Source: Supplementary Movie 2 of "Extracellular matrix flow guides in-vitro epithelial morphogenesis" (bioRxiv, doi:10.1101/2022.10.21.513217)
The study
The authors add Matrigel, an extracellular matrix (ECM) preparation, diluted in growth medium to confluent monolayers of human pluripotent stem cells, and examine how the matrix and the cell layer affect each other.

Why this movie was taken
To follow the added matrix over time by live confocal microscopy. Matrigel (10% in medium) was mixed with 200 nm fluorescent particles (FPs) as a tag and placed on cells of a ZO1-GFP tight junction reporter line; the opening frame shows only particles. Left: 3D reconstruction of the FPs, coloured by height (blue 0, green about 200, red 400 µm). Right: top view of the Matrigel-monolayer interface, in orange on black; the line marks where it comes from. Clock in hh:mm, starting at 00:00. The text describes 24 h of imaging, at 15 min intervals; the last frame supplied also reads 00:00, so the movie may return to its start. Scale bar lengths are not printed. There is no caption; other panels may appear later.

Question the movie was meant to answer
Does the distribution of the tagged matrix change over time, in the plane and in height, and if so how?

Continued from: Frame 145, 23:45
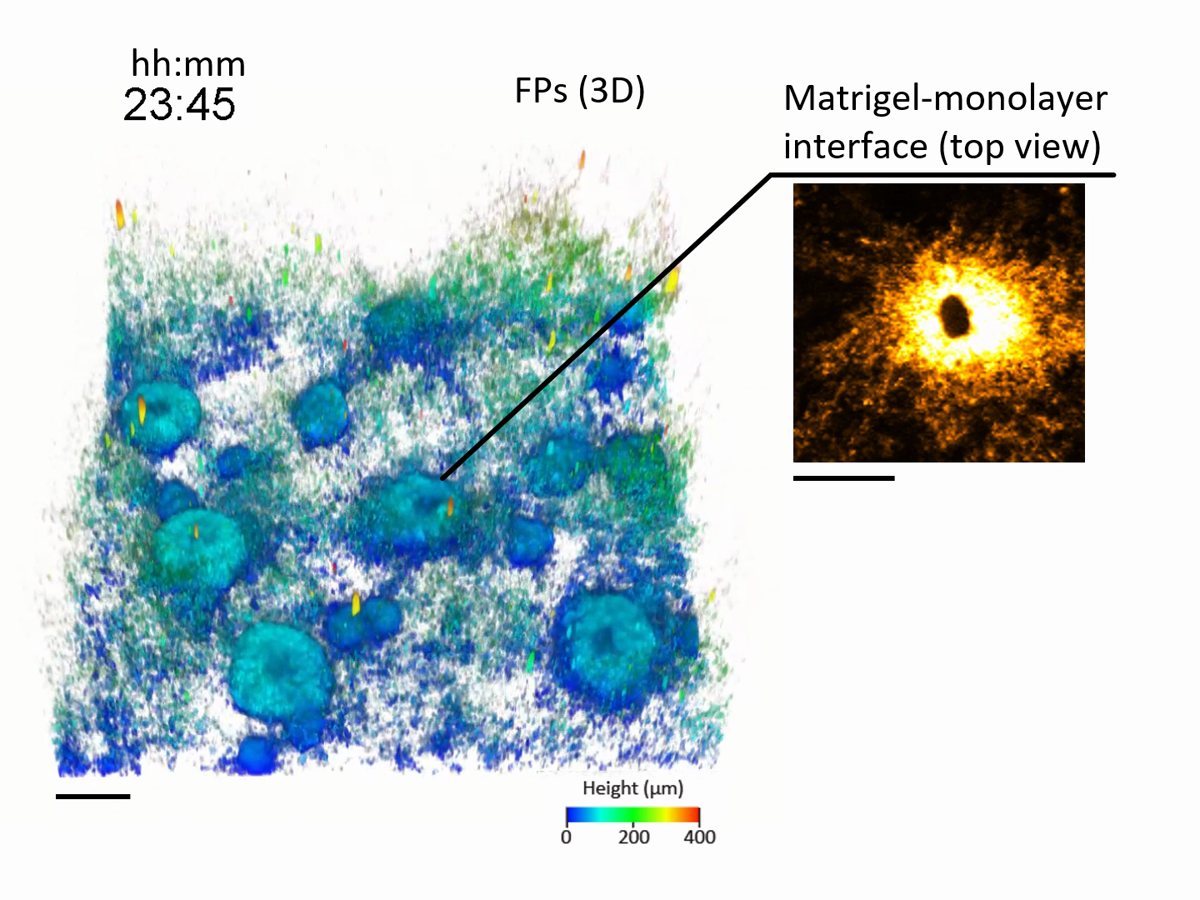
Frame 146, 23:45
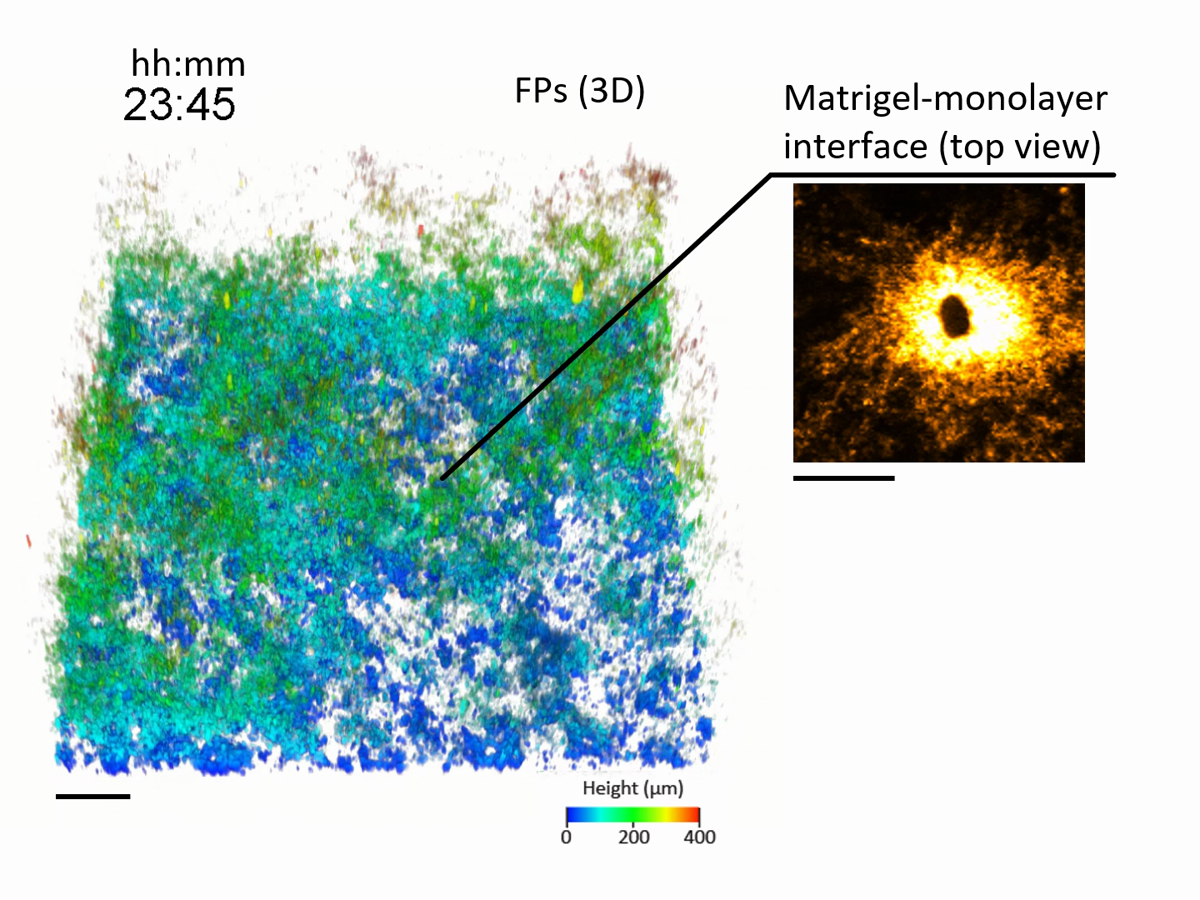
The matrix did not change here: the clock and the interface view are still at 23:45, with the same ring, core and radial strands, while the volume appears to have jumped back to its opening state. The mounds have not dispersed, so this interval carries no new biology.

The jump does set start beside end. The tagged matrix began as a broad, patchy cloud, almost all of it below 200 µm but spread unevenly through that depth, with no discrete mounds. After almost a day it is concentrated into separate rounded mounds with tops at about 70-85 µm, several of them dimpled, over thinned or bare ground. The matrix was therefore redistributed both in height and in the plane. Settling probably explains part of the lost height, but not the inward movement and radial alignment at the ring. Cell traction on linked matrix remains the likeliest driver, with cell-sheet flow as an alternative; seeing the ZO1-labelled cells would help separate them.

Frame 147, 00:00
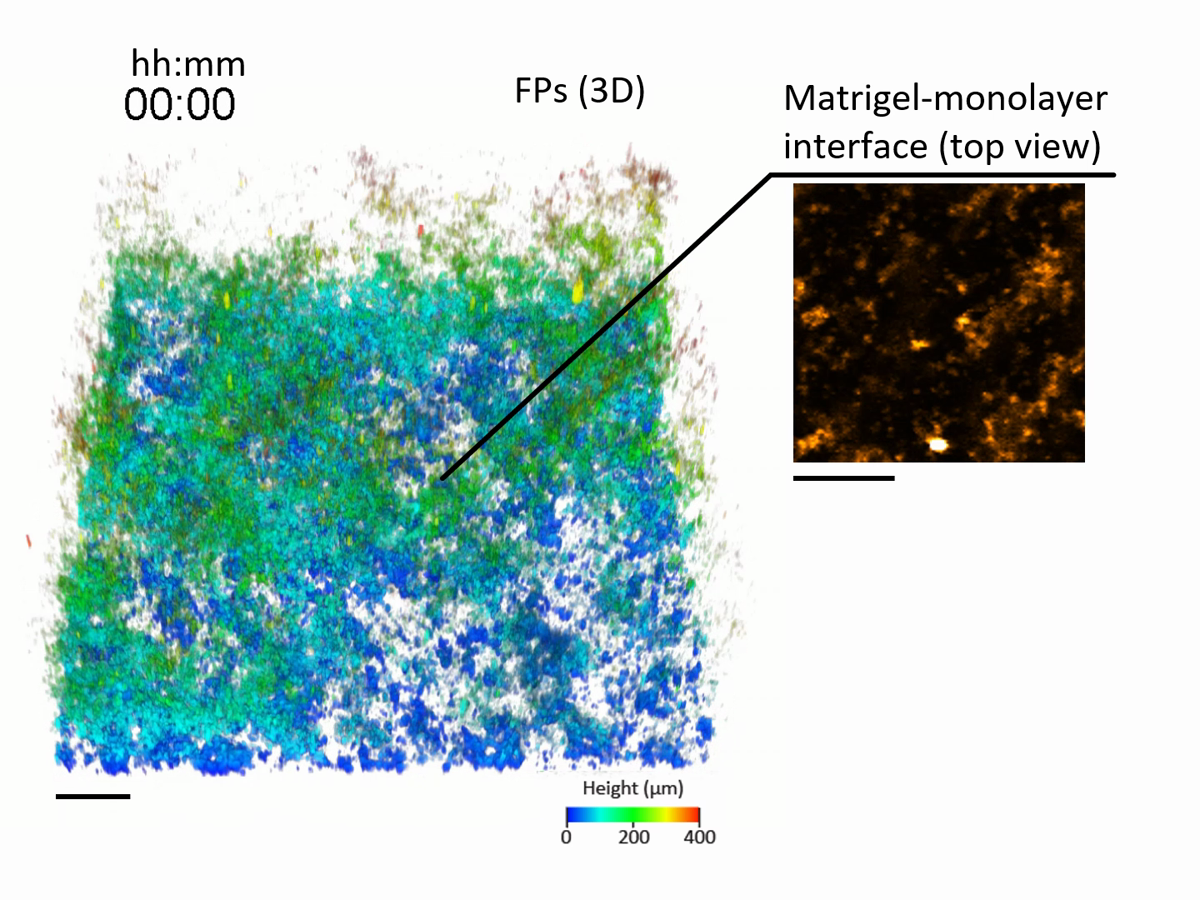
The matrix did not disperse: the clock and the interface view have now also returned to 00:00, joining the volume, so the movie has looped and this interval carries no new biology.

The return does let start and end be compared at the cell surface. The matrix there began as scattered clumps with no ring, no empty core and no radial order. By 23:45 it had become one dense collar around a particle-free centre, with strands pointing inward and sparser margins on some sides. The collar formed where there were only a few small deposits, so initial patchiness alone does not explain the focus. The bright aggregate, which began far from the centre, was carried into the ring, the clearest evidence of in-plane transport.

The tagged matrix therefore settled, linked up and was gathered into mounds. In a companion recording of the same study, particles over a cell-free surface stay evenly spread for 12 h, so contraction of the matrix by itself is unlikely and cells are needed. Whether they pull on connected matrix or carry it by flow of the sheet stays open, because this movie shows only particles.

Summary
The tagged matrix began as a patchy suspension above the stem cell sheet, nearly all below 200 µm, with scattered deposits at the interface (00:00). It rose briefly, peaking by about 00:30, then partly settled, while the deposits thickened and linked into strands, probably through laminin-collagen IV assembly. By 05:15 branches at one site had shortened into a compact focus, which opened into a ring by 07:00. From about 08:00 a bright aggregate accelerated toward it, merging by about 10:00, and by 13:15 a dense collar surrounded a particle-free core. Inflow was pulsed: fast at 09:30-13:15 (about 7% of the field width per hour), slower to 17:30, nearly stopped at 19:30-20:15, then fastest at 22:15-23:15 (about 11%).

Across the volume, low domes emerged from about 09:30. By 21:15 they were discrete, often dimpled mounds with tops at about 70-85 µm, separated by thinned matrix, and some neighbours later touched or merged. Cells pulling on linked matrix probably drove the gathering, but no cells are shown.

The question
Yes, the distribution changes both in the plane and in height; the movie answers this clearly. In the plane, scattered interface clumps (00:00) condense into a focus (05:15), then a collar with an empty core and radial surroundings (13:15, 21:15). In height, a broad cloud thins and the matrix concentrates into separate mounds at about 70-85 µm (21:15), although some remains suspended. The final 00:00 frame is the loop restart, not dispersal.

The movie answers the mechanism only partly. Settling cannot explain directed inward transport. The study's cell-free recording shows particles that stay evenly spread for 12 h, so matrix contraction alone is unlikely and cells are needed; traction and sheet flow remain unseparated. The interface view follows one site. Particles report matrix only while attached, but the companion laminin recording shows laminin collecting into similar mounds.

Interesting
First, the collar's core stays particle-free yet changes shape repeatedly (13:15 to 23:45). In the companion side view of such a ring, the gap is a narrow column open at the base, sometimes arched over by matrix, which fits something rising from, or a cavity opening at, the cell layer. I am confident of the exclusion, not its cause. Imaging ZO1, F-actin and nuclei with laminin staining would show what occupies it and whether matrix is also absent.

Second, distant material is drawn in along radial strands in pulses, with a pause and then a swirl of about ten degrees around the ring (19:30 to 21:15). This suggests tension carried over long range by an intermittent motor; I am moderately sure. Cutting strands by laser should produce recoil, blebbistatin or integrin-blocking antibodies should slow transport, and tracking cells would show whether the sheet flows and turns with the matrix.

Third, many mounds of different sizes emerge, and some neighbours appear to merge (19:30 to 23:45); laminin mounds in the companion recording also join. Foci may compete for limited matrix and coarsen; this is tentative. Varying Matrigel dose and cell density, then measuring mound spacing and merging over longer times, would test it.

